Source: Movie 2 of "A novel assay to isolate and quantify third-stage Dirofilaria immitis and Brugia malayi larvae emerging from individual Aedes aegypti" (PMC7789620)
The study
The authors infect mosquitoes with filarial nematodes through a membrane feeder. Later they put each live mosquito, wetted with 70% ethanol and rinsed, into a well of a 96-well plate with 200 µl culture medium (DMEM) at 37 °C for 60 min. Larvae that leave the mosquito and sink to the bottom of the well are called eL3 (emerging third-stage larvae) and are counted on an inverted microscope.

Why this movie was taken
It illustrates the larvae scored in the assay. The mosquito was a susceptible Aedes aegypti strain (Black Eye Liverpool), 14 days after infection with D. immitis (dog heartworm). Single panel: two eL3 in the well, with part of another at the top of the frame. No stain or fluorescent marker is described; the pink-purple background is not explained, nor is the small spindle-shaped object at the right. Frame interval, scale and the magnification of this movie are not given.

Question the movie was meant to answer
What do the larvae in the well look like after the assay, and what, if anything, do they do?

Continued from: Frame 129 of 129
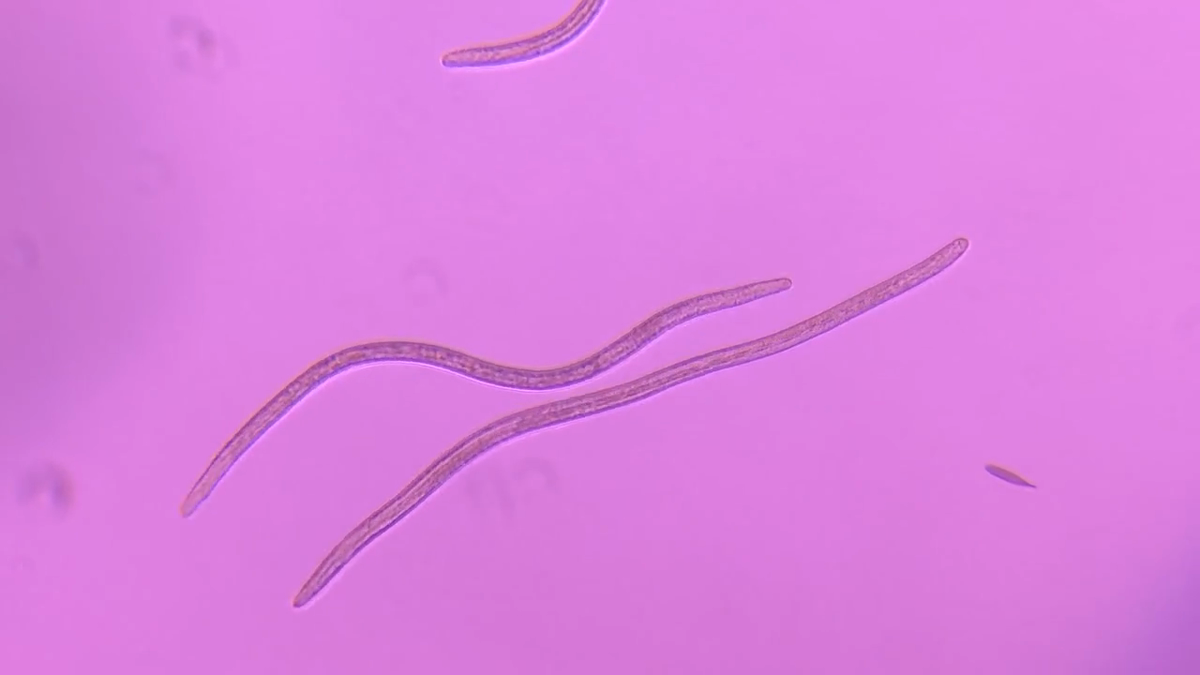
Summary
Each *Dirofilaria immitis* larva is a pressurised, flexible tube that longitudinal muscle can bend. Muscle shortening on one side makes a bend; relaxation, opposing contraction and probably cuticle recoil release it. Emergence from the mosquito preceded the movie.

Two whole larvae and part of a third bend throughout. The lower one folds most deeply around frames 61, 69 and 83, opens widely from frame 98, and is nearly straight at frame 129. The upper one opens its starting hook, is almost straight at that end by frame 79, then arches more strongly by frame 129. Contact between neighbours comes and goes, and around frame 98 their bodies overlap, so bending does not need contact and is not confined to one plane.

The worms keep their own pace. The third advances about every seven frames with striking regularity; the lower settles to roughly seven or eight frames per fold; the upper one's free end is slower and irregular.

Comparing distant frames corrects my early notes. Over short intervals bends grew and faded nearly in place, but between frames 1 and 129 the upper larva's crest moved from about 0.65 to 0.34 of its length, measured from the formerly hooked end, while an internal texture mark stayed fixed at 0.7. Fast, local bending therefore rides on a slow shift of the bend pattern. The lower larva's shoulder stayed near 0.3. Neither whole larva clearly travels; their centres shift by only a few percent of body length.

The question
The movie answers clearly for these larvae. They are slender worms with smooth, unbroken outlines and granular, lengthwise-lined contents, and they look intact from frame 1 to frame 129. They are alive: they repeatedly bend and straighten, as frames 1, 48, 79, 108 and 129 show. The nearby probable mosquito scale and out-of-focus debris creep slowly together, as the whole field would, and show none of the worms' rhythm, so drift cannot explain the shape changes.

They stay vigorous and uncoiled without clear travel by the whole larvae. *Brugia* third-stage larvae thrash in warm medium and coil as it cools [PMC7302863], so these postures fit warm medium, though the temperature during filming is not given. The movie does not show emergence, and it cannot independently confirm species or stage, test infectivity or tell how typical these larvae are. Without a frame interval or scale, bending rate per second and body length remain unknown.

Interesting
1. The upper larva's bends migrate slowly toward one end (frames 1, 48, 79, 108, 129), while a new curve is established near the other end by about frame 85. This could be a slow locomotor wave beneath faster local bending. I am confident of the shift, unsure of its purpose. Identifying head and tail at high magnification, then tracking curvature along the midline, would test it; agar or viscous medium would show whether more grip produces travel.

2. The third larva shows less of its body at the end, its visible tip having moved toward the unseen part. It may be backing away, or bending outside the field. The change is clear, the cause unknown. A wider view would decide.

3. The lower larva's folds were out of step with the third's advances around frame 46, came into step by frame 69 and stayed close to it, with small lags, to the end. Weak mechanical coupling is possible; two independent rhythms of nearly equal length are equally plausible. The upper larva matched only at times. Longer recordings of larvae alone, paired at set distances, and beside immobilised larvae would separate these.

